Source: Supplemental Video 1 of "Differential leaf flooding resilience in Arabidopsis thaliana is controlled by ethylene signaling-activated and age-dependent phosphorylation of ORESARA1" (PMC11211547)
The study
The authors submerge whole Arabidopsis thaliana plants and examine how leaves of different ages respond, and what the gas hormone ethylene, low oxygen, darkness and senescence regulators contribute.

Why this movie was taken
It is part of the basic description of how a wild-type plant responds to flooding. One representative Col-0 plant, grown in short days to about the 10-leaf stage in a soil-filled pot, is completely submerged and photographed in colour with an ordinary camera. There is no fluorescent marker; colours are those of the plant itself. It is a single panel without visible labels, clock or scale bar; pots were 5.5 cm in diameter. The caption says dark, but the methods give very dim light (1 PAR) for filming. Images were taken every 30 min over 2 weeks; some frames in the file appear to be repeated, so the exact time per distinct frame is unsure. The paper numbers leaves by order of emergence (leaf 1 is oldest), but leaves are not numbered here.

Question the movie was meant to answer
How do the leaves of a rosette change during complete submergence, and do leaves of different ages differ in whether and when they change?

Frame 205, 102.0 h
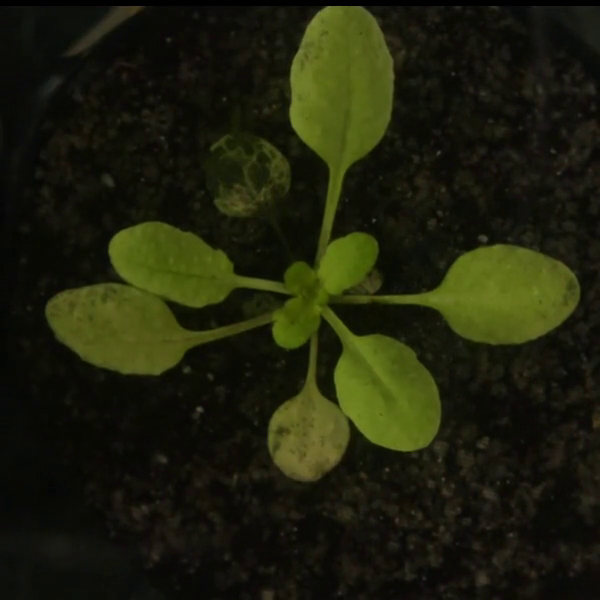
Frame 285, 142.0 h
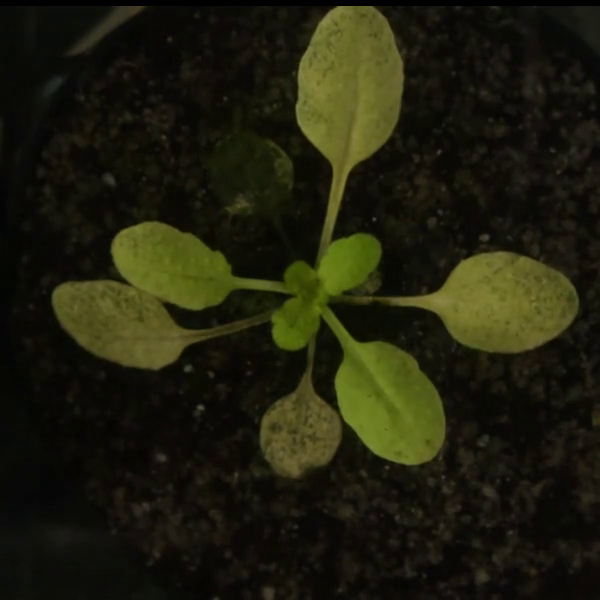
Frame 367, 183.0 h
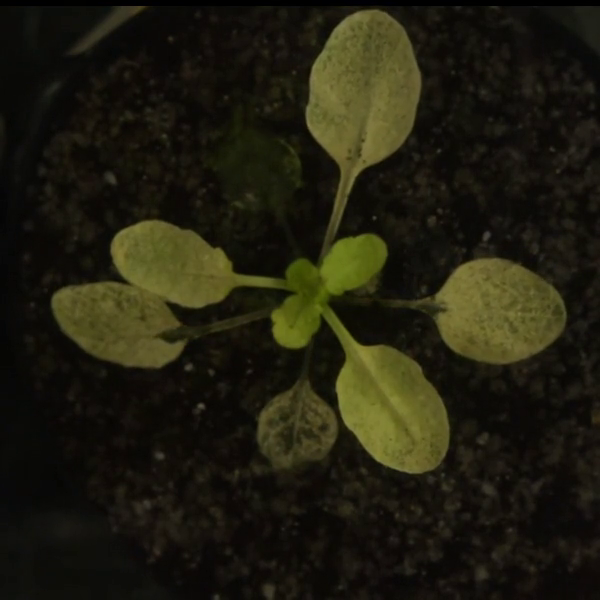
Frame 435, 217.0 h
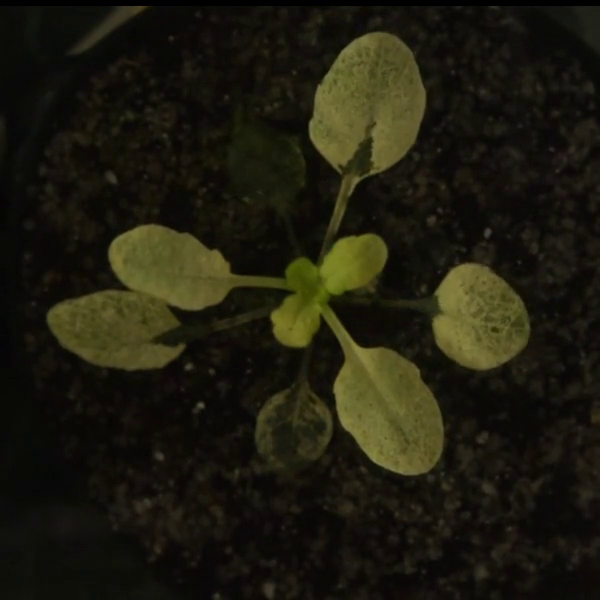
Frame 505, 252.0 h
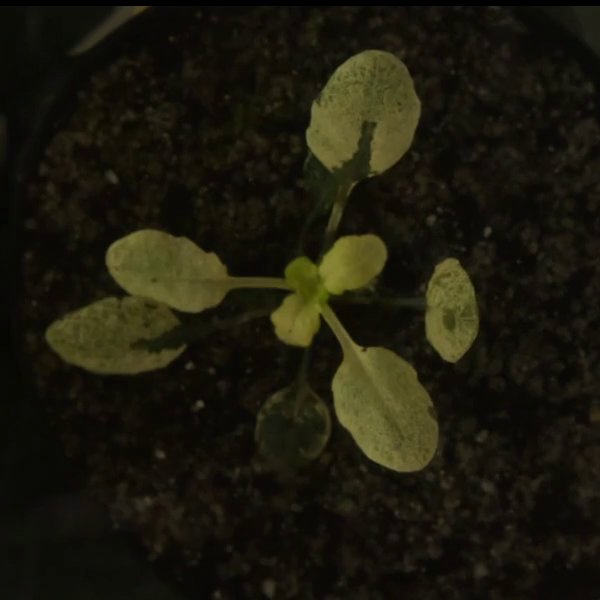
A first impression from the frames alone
Paling appears to break strict age order: a probably younger leaf loses chlorophyll before its older neighbour. Seen: leaf directions step round the rosette by about 110-170 degrees (mean near the golden angle) in one rotation. Inference: the order is right-hand elongated leaf (3), large rounded leaf (4), largest blade (5), elongated leaf beside the second small leaf (6), leaf beside the rounded one (7), then three central leaves (8, 9, 10), which fits the stated 10-leaf stage. On this numbering, probable leaf 7 is yellowing at 153-163 h while probable leaf 6 is still strongly green. Leaf 4 pales before leaf 3, and leaf 9 seems to yellow at its tip before leaf 8. Age sets the broad gradient, but neighbours in the sequence swap. The notes assumed a simple old-to-young order without numbering the leaves.

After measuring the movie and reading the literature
Flooded leaves yellow slightly out of age order
In a flooded Arabidopsis plant the old leaves yellow first overall, but in three of six neighbouring leaf pairs the slightly younger leaf turned yellow about 15 hours before its older neighbour, so age order is a gradient and not a strict queue.

A submerged Arabidopsis rosette is said to dismantle its leaves strictly from oldest to youngest. The first reader inferred leaf numbers from the spiral and claimed that neighbours swap. Both parts hold in this plant; why they swap is untested.

The numbers are right. Fig. 1A shows this very plant with the authors' labels, and they match the inferred numbers for leaves 3 to 10.

The swaps are in the pixels, in 3 of 6 adjacent pairs. Leaf 7 and leaf 6 begin at the same hue, but leaf 7 crosses 66 degrees at 144 h and leaf 6 at 159 h. Leaf 4 precedes leaf 3 (102 against 117 h) and leaf 9 precedes leaf 8 (183 against 198 h). Green-to-red ratio and three separate blade zones agree, so glare or a yellow tip is unlikely to be the reason. Age still dominates: Spearman 0.93 and about 14 h per leaf. Each swap is about one step of the queue.

Other plants also break strict order, but with different pairs. In the second movie, with inferred numbers, 2 of 6 adjacent pairs are inverted in Col-0 (6 before 5, and narrowly 8 before 7) and 1 of 5 in ore1 (6 before 5). The total is 6 of 17 pairs in three plants; the other 11 follow age or are near ties. Comparisons with leaf 3 there are weak or depend on the threshold. In Fig. S1, from the dark experiments, one of five labelled Col-0 plants is clearly out of order after a day of recovery, two are in order and two cannot be ranked.

In the main plant, left-pointing leaves pale early for their age (r=0.89, n=8, a test chosen after looking), and the soil is brighter on the right. Uneven dim light or mutual shading could therefore matter. The sidedness does not recur in the two other plants, and the differing pairs argue against a fixed leaf-number rule. Ordinary local variation between leaves of almost equal age is the most likely account. Whether tissue collapse follows a different order from paling is only hinted at.

The paper pictures the swaps but does not mention them in the passages read; it bins leaves 1-2, 3-5 and 6-8, or compares leaf 3 with leaf 7. Its 2026 follow-up uses age categories too. Non-sequential senescence is known in wheat (abstract only). The finding qualifies the word 'strict'; it does not challenge the old-versus-young conclusion. A useful test would be rotated pots in full darkness with numbered leaves and chlorophyll assays in many plants.

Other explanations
1. Wrong leaf numbers. Rejected for the main movie by labels in Fig. 1A, about 0.03; still possible in mmc7, about 0.15.
2. Optical or colour artefact. Paired leaves start within about 1.5 deg and the order holds in hue, G/R and three blade zones. Hue and G/R come from the same camera and are not independent of it. About 0.05.
3. Position or dim side light (1 PAR). For: main-plant residuals from the age trend track left-right direction (left pales early; r=0.89, n=8, p=0.003, chosen after seeing the data) and soil is brighter on the right. Against: r=0.16 and -0.22 in the two mmc7 plants. Soil brightness may not equal light dose. About 0.35 as contributor in the main plant; overlaps with local heterogeneity.
4. Mutual shading. Leaves 4 and 7 overlap early and are the early members of their pairs; the pair 9/8 has no such overlap. About 0.2 as contributor.
5. Fixed leaf-number or vascular-sector rule. Predicts the same swaps in every plant; they differ. About 0.1.
6. Paling and death are separable. Leaf 7 paled first, yet collapsed patches at 294 h are equal in 6 and 7 (about 10%). In mmc7 Col-0 leaf 3 darkens at 140 h and leaf 6 at 168 h, but leaf 8 already at 142 h. Suggestive only.

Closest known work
PMC11211547 (source, opened): same plant, old-to-young gradient; differs in calling it strict and binning leaves.
PMC13591405 (nearest other paper, opened in passages): same group's follow-up; sequential leaf death by age category, leaf 3 against 7; no neighbour inversion in the passages read; its figures not viewed. Left as new: per-leaf paling times with swaps inside those categories.
PMC5096701 (not opened, abstract opening only): wheat cultivars with non-sequential senescence, flag leaf before older second leaf; same kind of inversion, not flooding.
PMC7918785 (not opened, abstract opening only): individually darkened Arabidopsis leaves senesce; relevant to the shading rival.

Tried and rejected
Numbering error in the main plant (rejected by Fig. 1A labels). Tip-only yellowing (three-zone test). Starting colour difference between pairs. A universal left-right effect (only in the main plant). A fixed leaf-number rule (pairs differ between plants). My earlier statement that both mmc7 plants pale 6-8 before leaf 3: weakened by the finer test. Late dark-patch fractions of leaf 6 against 7 at 316-336 h: disc overran the blade edge, not used.

